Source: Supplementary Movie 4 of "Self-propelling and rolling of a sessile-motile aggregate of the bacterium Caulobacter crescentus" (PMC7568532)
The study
The authors film rosettes of the bacterium Caulobacter crescentus (wild-type CB15). These are clusters of mostly sessile stalked cells joined near the centre by their stalks; a dividing member can carry a flagellum. They ask whether and how such clusters move, and whether a nearby solid surface matters.

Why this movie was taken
It is the far-from-surface case (rosette radius 3.8 µm, gap to the surface about 20 µm), paired with another movie of a rosette close to the surface. The rosette is in growth medium between two coverslips about 50 µm apart, imaged by phase contrast (100x oil objective), with no fluorescent marker. Main panel: a 3D plot with a sphere standing for the rosette, its position and orientation computed from the images; dark blurred shapes on the floor and walls appear to be its projections. The meaning of the sphere's colours is not stated. Inset, lower right: zoomed-in phase-contrast view with the model's yellow mesh overlaid. Stated view size 47 × 36 µm; axis units not printed, presumably µm. The printed clock runs from 0.00 to 13.66 s in the usable frames.

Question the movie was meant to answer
How do the position and orientation of a rosette far from a surface behave over time, and how are they related?

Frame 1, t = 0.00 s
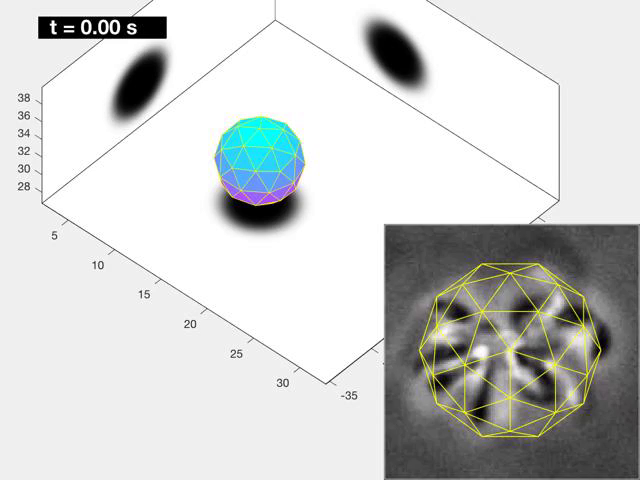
A Caulobacter rosette is a cluster of mostly non-swimming stalked cells, each holding on by the adhesive holdfast at its stalk tip, so the stalks meet near the centre and the cell bodies point outward. The inset shows this: elongated bodies radiate from a common hub, unevenly spaced, and one reaches slightly beyond the fitted sphere. In this species a dividing cell builds a flagellum at the pole opposite its stalk, so any active flagellum here should sit at the rosette's periphery. Its rotary motor could then drag the whole cluster: thrust passing off-centre would turn it as well as push it, and several flagella would add their forces and torques. At this scale viscosity stops motion almost as soon as the drive stops.

With the surface about 20 µm away, wall drag and contact should matter little, so the test is whether position and orientation change together. Thermal motion is the alternative; for a 3.8 µm sphere in water I estimate about 1 µm of drift per axis and 15–20° of turning over 14 s.

At time zero the rosette is intact and in suspension, with its starting pose set by the model. Flagella are too thin to see here, and one frame cannot reveal whether any are working.

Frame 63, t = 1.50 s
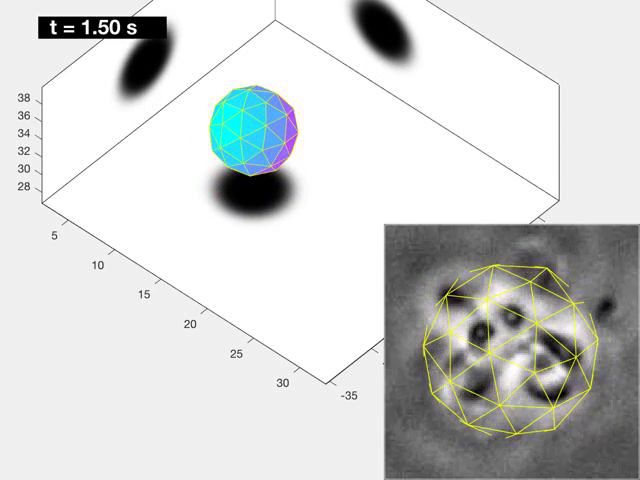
The rosette moves and turns at the same time, far too fast for heat alone, and near 1.2 s its turning reverses, so flagella are probably driving it and their net torque changes. The modelled axis tips about 40° in the first 0.75 s and about 25° more by 1.2 s, then swings back some 24° by 1.5 s; I would expect only about 5° from thermal turning in all. The cells support a real rotation: bodies seen side-on give way to two end-on cells, as dark-centred rings, and between 0.4 and 0.7 s two long curved cells swing out well beyond the fitted sphere without leaving the cluster.

The centre rises almost 1 µm, sinks about 2 µm by 0.94 s, nearly stops, then climbs about 3 µm at up to 9 µm/s. Depth is inferred from the images, so the peak speed is its least secure part.

Off-centre thrust would explain moving and turning together. A motor changing direction could explain the reversal: in Caulobacter predivisional cells held on beads, pushing lasts about 2.2 s and pulling about 1.2 s on average (PMC9568603). No flagellum is visible here.

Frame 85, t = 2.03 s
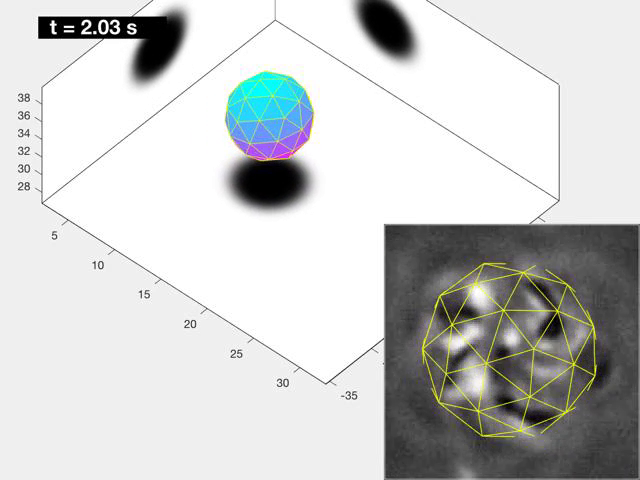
The rosette keeps turning as its path bends from a climb into sideways travel, as expected if thrust comes from a flagellum fixed to the cluster and turns with it. The modelled centre rises about 1 µm until roughly 1.77 s, then drifts sideways and sinks slightly. The net shift is about 1.5–2 µm in 0.53 s, against perhaps 0.25 µm per axis from heat. Orientation swings by tens of degrees (heat alone, about 3°), gradually at first and apparently fastest in the last 0.1 s.

The cells support this rotation: the two end-on bodies tilt into side view and lose their ring shape, a curved cell at the rim swings over the face of the cluster, and another slides some 35° along the edge. The bright halo around the cells also fades, consistent with a change in depth, though tilting bodies contribute too. This is the first hint that travel direction follows orientation; one bend cannot rule out changing flagellar activity.

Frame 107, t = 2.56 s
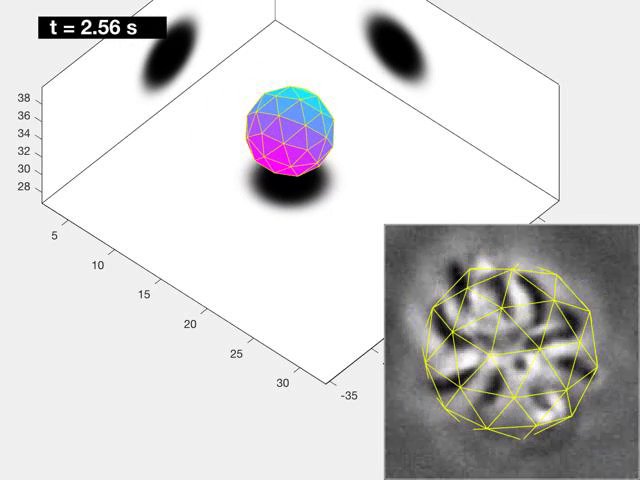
The rosette keeps turning while its path curves over from sideways travel into descent, strengthening the case for thrust that is fixed to the cluster and rotates with it. The modelled centre moves about 2 µm sideways, mostly before 2.3 s, and sinks nearly 2 µm, mainly between about 2.1 and 2.4 s, before slowing. That is roughly 5 µm/s overall, far above thermal drift.

Orientation turns through some tens of degrees, and the cells confirm it. A curved cell near the hub swings end-on, becomes a clear ring, and is carried outward to the rim. On the opposite side a longer body swings out past the fitted sphere, then changes angle again. It could be a dividing cell, but no flagellum or constriction identifies it as the driver.

The bright halo returns and the radiating bodies sharpen, consistent with the descent, though modelled depth depends on these same images. Climb, sideways travel and descent now suggest a looping or helical path, but no full turn has yet repeated.

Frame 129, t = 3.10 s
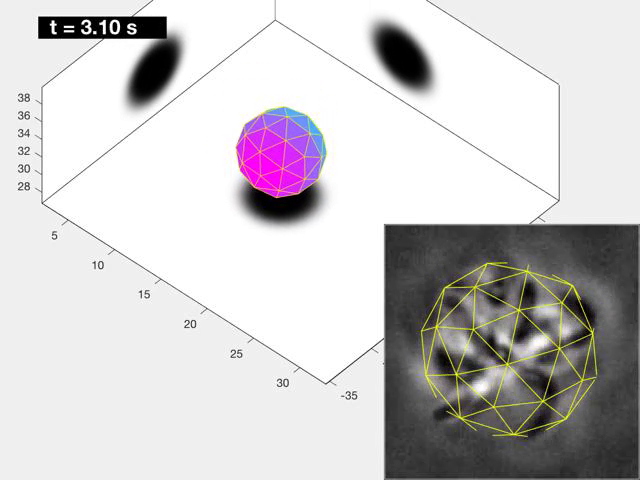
The rosette's drive changes briefly while the cluster keeps turning. Its centre almost stops at the start of the interval, then its sideways drift reverses: it rises about 0.5 µm by 2.77 s, then sinks about 1.1 µm while travelling another 1.5 µm sideways, reaching 7 µm/s. The whole cluster turns only about 40° here, yet by 2.65 s travel points some 100° away from its earlier direction as judged from the rosette's own frame, and by 3.0 s it has largely swung back. Flagella fixed to the cluster and pushing steadily cannot do that, so one or more motors probably paused or reversed for a few tenths of a second, unless depth error made the small rise.

Rotation slows to about 50°/s near 2.8 s but never stops. The ring-shaped, end-on cell at the rim swings into side view within about 0.2–0.3 s, showing a long curved body beyond the fitted sphere, then tilts back inside.

Near 2.9 s a separate free cell darts past at tens of µm/s without joining, several times faster than the rosette. The halo dims despite the net descent, so halo alone is a poor guide to depth.

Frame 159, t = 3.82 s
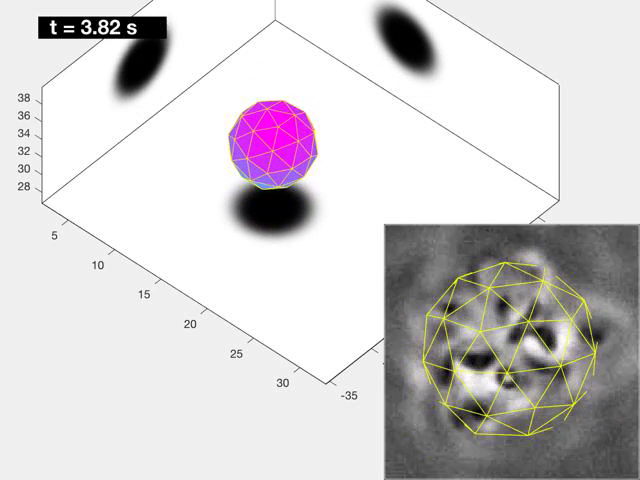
The rosette turns from a shallow descent into a second climb, as a cluster would if its flagellar thrust were fixed to the body and rotated with it. The modelled centre first travels about 1.5 µm sideways while sinking roughly 0.7 µm, levels off near 3.4 s, then rises about 3 µm with increasing speed and little further sideways travel. One pole of the model swings from facing sideways and slightly down to facing up, and the climb develops along with that swing. This is the best evidence so far that travel direction follows orientation.

The cells turn too: a body projecting past the fitted sphere drops back inside, an end-on ring near the opposite rim appears and goes, and another ring forms nearer the hub.

Climb, descent and renewed climb about 2 s later favour a loop or helix, though one repeat is weak evidence. The speed is still uneven, and the cells blur during the fastest rise, so depth, and hence the peak speed, is least certain there.

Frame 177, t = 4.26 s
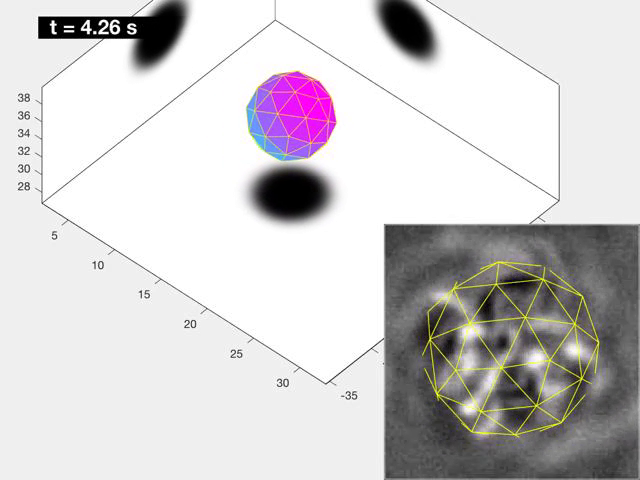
The rosette's second climb levels off into sideways travel, repeating the bend seen near 1.8 s and strengthening the case for flagellar thrust that turns with the cluster. The modelled centre rises about 1.7 µm, nearly all before 4.04 s, then holds its height while sideways motion continues. It goes about 2 µm sideways overall. The combined speed, roughly 6 µm/s, is far above thermal drift. The pole that had swung upward during the climb now tips sideways, broadly toward the new direction of travel.

The cells support this turn. A small dark profile moves steadily about 1.5 µm across the cluster's face, consistent with some 25° of rotation. Beside the hub, a curved cell tilts end-on into a ring by about 4.0 s, then loses that shape, while other bodies become visible at the rim.

Two similar bends about 2.3 s apart suggest a looping or helical cycle of that period, though unsteady motors could still produce it by chance.

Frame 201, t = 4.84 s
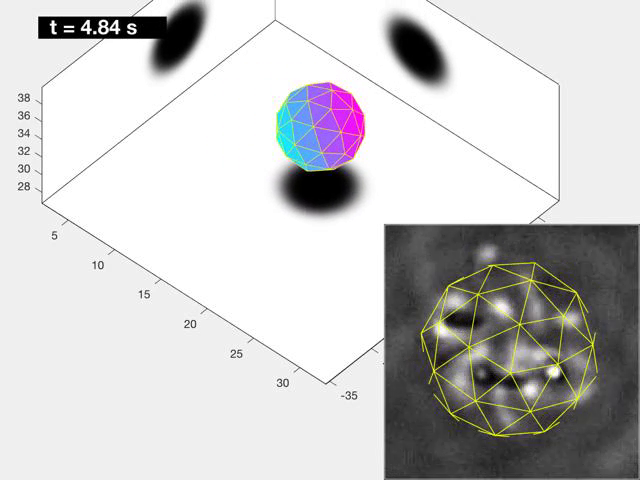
The rosette goes over the top of its second climb into a descent, so the sequence of climb, sideways travel and descent has now appeared twice, about 2.3 s apart. This favours flagellar thrust fixed to a steadily turning cluster over unrelated changes in motor activity, although two cycles remain modest evidence. The modelled centre moves roughly 2 µm sideways, mostly before 4.55 s. It sinks about 2 µm, half of that in the last 0.2 s, so sideways motion gives way to downward motion. The pole that faced partly toward the viewer swings sideways by about 30–40°, with most of the turn before 4.65 s. The steepest descent therefore follows the fastest turning.

In the phase image, a dark curved body swings in from near the rim, lies across the hub by 4.65 s and continues over the face. Meanwhile a bright spot moves the opposite way and passes beyond the fitted sphere. If they lie on opposite faces, as seems likely, the cluster is rolling as a unit.

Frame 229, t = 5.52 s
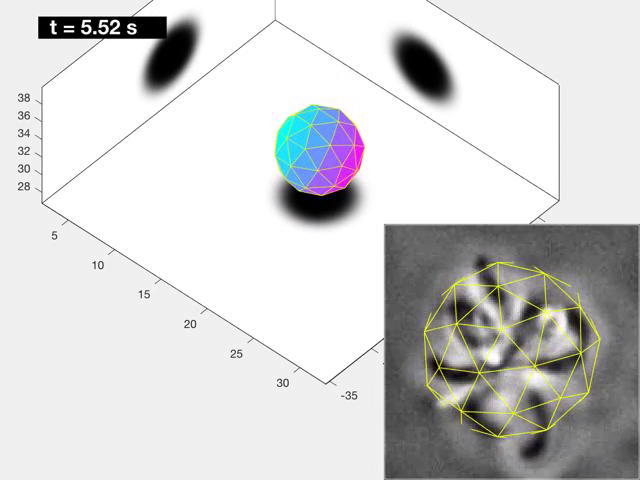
The rosette keeps turning while its descent stalls and then resumes, so travel and rotation are not in fixed proportion. The modelled centre drops about 0.5 µm by 4.96 s, creeps at about 1 µm/s near 5.1 s, then sinks again and moves sideways. It covers about 2 µm in all (roughly 3 µm/s), about half the speed of the second climb.

Through the lull the cluster still rotates at about 75°/s. A curved body lying across the face is carried outward and around the rim until its end projects past the fitted sphere, while bodies projecting at the opposite rim mostly drop back inside. The modelled axis tips down by nearly 40° before 5.3 s, while travel is slow, and by only about 14° afterwards, as travel picks up.

The slow phase comes about 2.5 s after the lull near 2.5 s. Opposed or briefly reversed flagella could leave torque but little net push; depth errors that vary with orientation could add to it.

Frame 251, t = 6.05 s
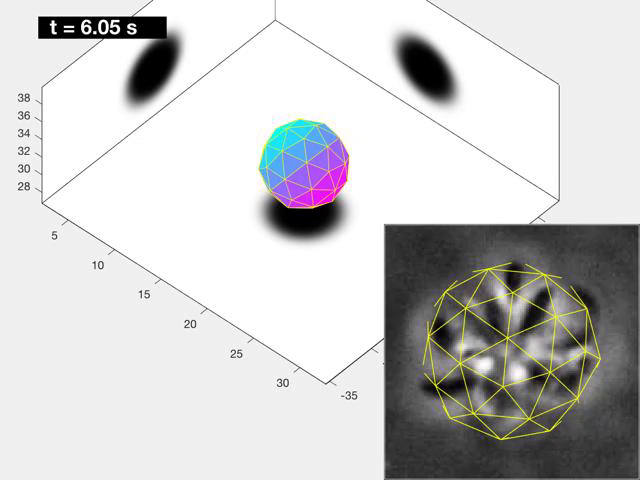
The third climb starts roughly on schedule but fails, so the 2.3 s cycle I proposed now looks too regular. The modelled centre stays level until about 5.7 s, rises roughly 0.7 µm by 5.9 s, then loses most of that height. By the same phase of the second climb it had already gained a few micrometres. Sideways travel dominates instead, about 2 µm in total (4 µm/s), still well above thermal drift.

One pole of the model tips downward by perhaps 30°, rather than swinging up as a pole did in the second climb. The missing climb can therefore still fit thrust fixed to the cluster, with the rotation axis or the balance between flagella having shifted. The small rise alone could be a depth error.

Cell positions confirm the turning: the body projecting past the fitted sphere fades from view by 5.7 s, another sharpens at the neighbouring rim, and an end-on ring beside the hub disappears by 5.9 s.

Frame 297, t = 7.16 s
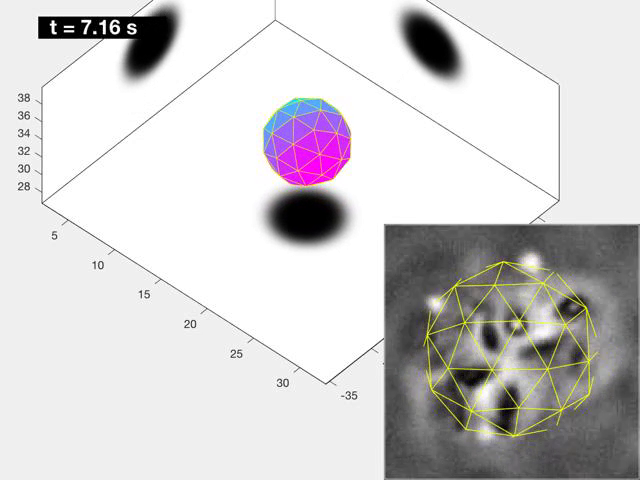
The rosette comes almost to rest and then makes its third climb, turning in a new way, as if its set of working motors had switched. The modelled centre wavers by about 0.5 µm in height and shifts nearly 1 µm sideways by 6.4 s. Near 6.6 s it moves at only about 0.5 µm/s while turning drops to about 40°/s, its slowest so far apart from the reversal near 1.2 s. It then rises about 3 µm with increasing speed, reaching nearly 8 µm/s, and moves about 1.4 µm sideways.

The cells show the pause and the change. An end-on ring near the hub hardly moves from 6.4 to 6.6 s, then is carried outward. Cells that had circled one way in the view since about 1.5 s now circle the other way at up to 40°/s. The modelled pole comes up from well below horizontal to level, about 20° of it before the climb begins.

Seen from the rosette's own frame, travel flips by roughly 150° across the pause although the cluster turns little. A thrust fixed and steady in that frame cannot do this; one or more flagella reversing, or a different set taking over, would explain it. Climbs began about 3.2 s apart this time, against 2.4 s before.

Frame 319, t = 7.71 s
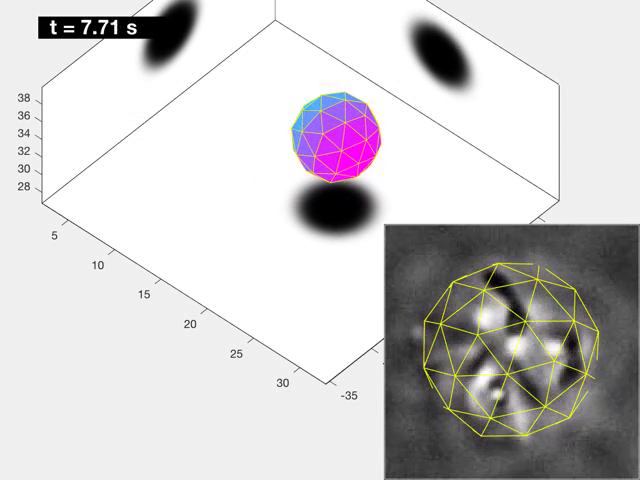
The rosette goes over the top of its third climb, repeating the order of climb, sideways travel and descent for a third time. The modelled centre gains about 0.5 µm by 7.33 s, sinks about 0.9 µm by 7.6 s, then holds level. Meanwhile it travels about 2.5 µm sideways, or nearly 5 µm/s, which is still far above thermal drift.

The cells show one coherent roll. A long curved body comes over one rim and extends toward the hub, bodies at the two neighbouring rims slide the same way, and an end-on ring takes shape on the far side of the hub by 7.5–7.6 s. The modelled pole lies close to horizontal and tips up by only about 15° even as the path bends down, so the rotation is largely about that pole and thrust need not point along it.

Tops near 1.8, 4.2 and 7.3 s keep the order but not a fixed period. That fits flagellar thrust carried around by the cluster but changing between climbs, although the small height changes may include depth error.

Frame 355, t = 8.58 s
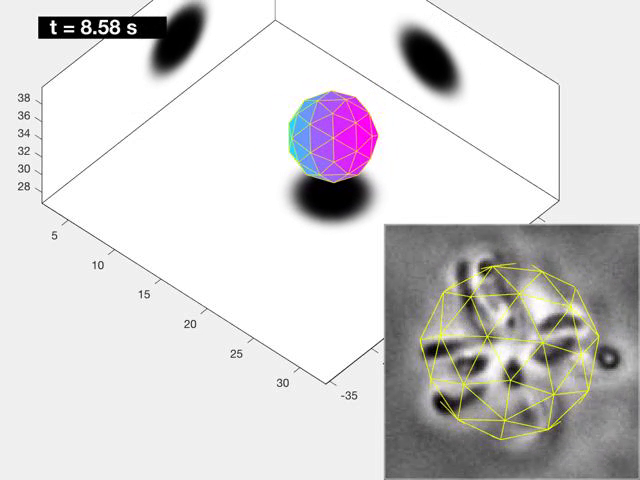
The rosette slows after its third top and then resumes its descent, as it did after the first two, while its rotation speeds up rather than slowing. The modelled centre falls to about 1.4 µm/s near 7.85 s and shifts only about 0.7 µm by 8.1 s, against about 0.2 µm per axis from heat. It then sinks roughly 1.1 µm and moves about 1 µm sideways. At the slowest point the cluster turns at about 135°/s, so its motors are clearly working; their pushes probably oppose one another while their torques still add.

The cells confirm the turning: a curved body at one rim slides steadily around it, and after 8.3 s bodies at three parts of the rim circle the same way. The modelled pole stays slightly above horizontal and swings around sideways by about 40°.

As the cluster sinks, its cells sharpen into a radial array. One ring-shaped, end-on profile just beyond the fitted sphere moves with the rim, so it is probably a member cell, perhaps long or bent; the free cells that dart past elsewhere in the movie cross within a few frames.

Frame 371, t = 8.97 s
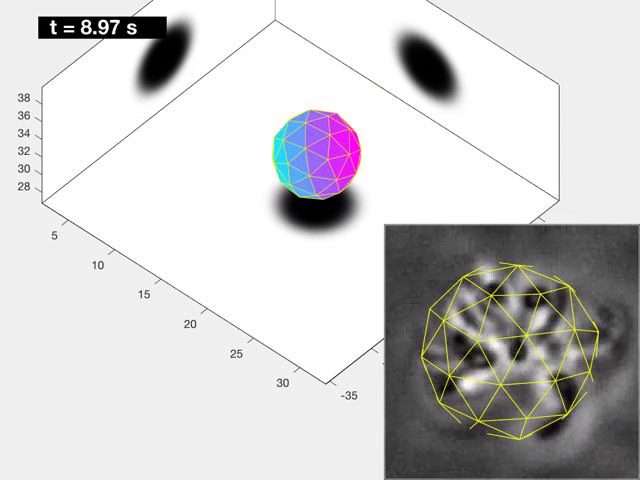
The rosette leaves its lull and speeds up, levelling out of its third descent as it goes, so its flagellar drive is clearly still strong. The modelled centre travels about 1.7 µm sideways and sinks roughly 0.9 µm, all of it before 8.8 s. Its speed peaks near 7 µm/s, far above the 0.2 µm per axis expected from heat over this interval.

The cells show how it turns: an end-on ring forms beside the hub by 8.7 s and stays nearly in place until 8.9 s, while bodies on three parts of the rim circle the same way by about 10°. That in-plane part is only about 20–25°/s of a total near 80°/s, so most of the turning is a roll about an axis lying across the view, which brings other cells into and out of side view.

The ring beyond the fitted sphere circles with the rim and tips into a solid, curved body, which strengthens the case that it is an attached member. The cells then blur although modelled depth hardly changes, so late height is uncertain.

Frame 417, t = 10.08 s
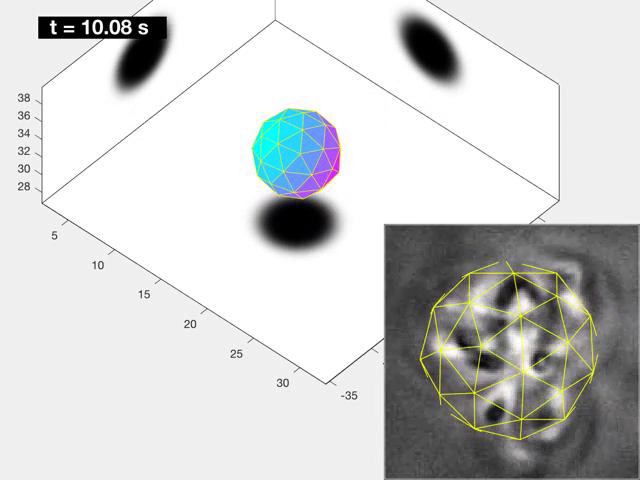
The rosette starts a fourth climb while still turning as a unit, about 2.8 s after the third climb began, so climbs recur about every 3 s but not strictly. The modelled centre sinks about 0.5 µm in all by 9.45 s, with a small rise on the way, then climbs nearly 3 µm at up to 7 µm/s before slowing near the end. It also drifts about 2.7 µm sideways, nearly all of it before 9.9 s.

Cells on opposite parts of the rim circle the same way: a body projecting past the fitted sphere slides around the rim between 9.33 and 9.72 s, and an end-on ring across the cluster moves some 20–25° in the last half of that time. That coherence points to rotation of the whole rosette, not swaying cells. In-plane turning peaks at about 45°/s near 9.6 s, as the climb reaches full speed.

One pole of the model tips up steadily, from about 10° below horizontal to over 40° above it, and was rising well before the climb began. The climb therefore follows a gradual reorientation, but thrust is probably oblique to this pole.

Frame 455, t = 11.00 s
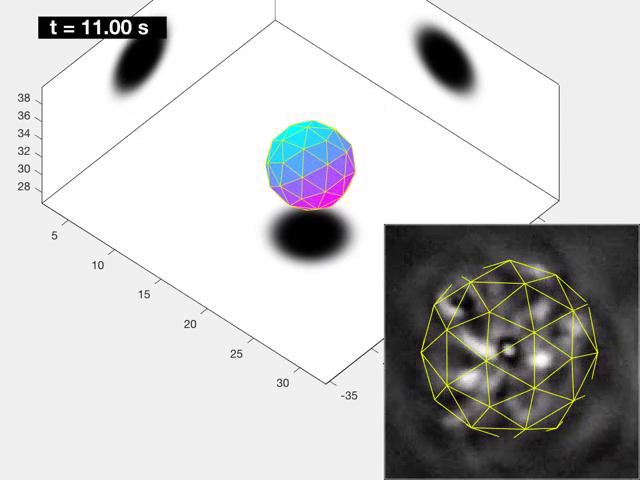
The rosette goes over its fourth top and starts down, so its path again curves over after a climb. The modelled centre wavers, rises about 0.7 µm above its starting height to a peak near 10.7 s, then loses that height. Sideways motion dominates: about 0.9 µm by 10.4 s, then a sharp bend and about 1.6 µm more. At roughly 3 µm/s this still far exceeds thermal drift.

As the path bends, one model pole, already tilted up by about 40°, turns by another 40° and ends some 55° above horizontal. A long curved cell near the rim swings inward, lies side-on at 10.7 s and becomes an end-on ring at the hub by 11.0 s, indicating a real roll.

The last two intervals between tops are about 3.1 and 3.4 s, against 2.4 s earlier, while the cluster takes about 4.6 s to roll once. One steady thrust fixed to the cluster should give one top per roll. Tops that come faster and at different orientations mean that the thrust also changes within the cluster's own frame, as several flagella switching independently would cause.

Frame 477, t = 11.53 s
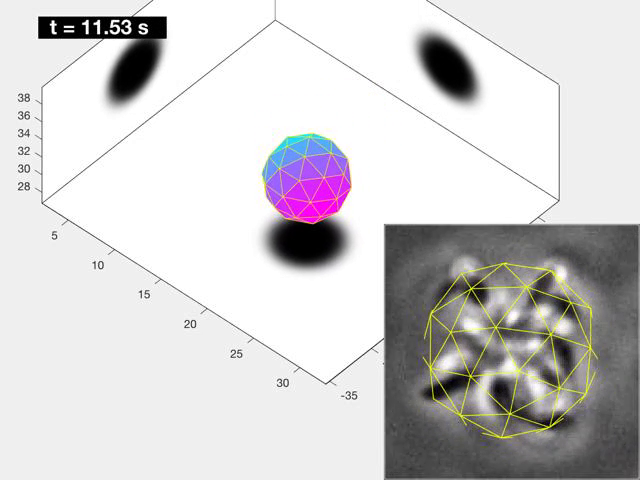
The rosette sinks past its fourth top at only about 2 µm/s, so slow travel again follows a peak while the cluster keeps turning. The modelled centre drops about 0.9 µm and shifts roughly 0.7 µm sideways, against about 0.25 µm per axis from heat. The sideways part comes first and then bends, leaving mostly descent after 11.26 s.

The cells show that rotation continues, at about 80–95°/s overall. The end-on ring at the hub moves about 0.7 µm in 0.1 s, roughly 10° of roll, then fades. Another end-on cell slides over the rim and shows a pale ring beyond the fitted sphere, with a dark body leading inward, so it is probably an attached member. The modelled axis swings about 45° through the interval at an even rate.

Steady thrust fixed to a near-spherical cluster should not slow like this while the turning stays brisk; varying motors that partly oppose each other, or orientation-dependent depth errors, are needed.

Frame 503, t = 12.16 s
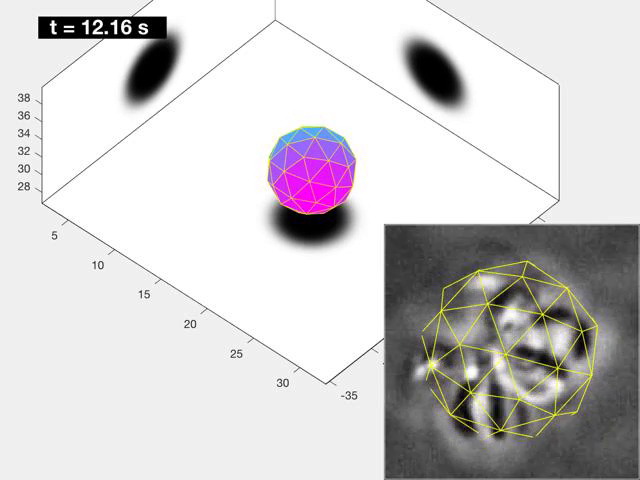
The rosette leaves its slow phase and plunges into its fourth descent, so the recurring lull again ends with drive restored. The modelled centre holds height until about 11.9 s while travelling roughly 1.4 µm sideways. It then sinks about 1.4 µm and moves over 1 µm further in the last 0.2 s, perhaps 8 µm/s, though depth error could inflate that peak.

Cells at the rim show coherent turning throughout: a curved body slides some 30° around one side, and bodies elsewhere on the rim circle the same way, so part of the rotation is about the line of sight. Tilt is added, as one model pole swings perhaps 20–30° toward the viewer.

The pale ring beyond the fitted sphere becomes a dark curved body by 11.75 s, with a second dark segment leading inward, then blurs out of view. That supports an attached member, possibly a long dividing cell that could carry a flagellum, although two overlapping cells would look similar. Rotation continued while speed changed severalfold, so the thrust probably varies.

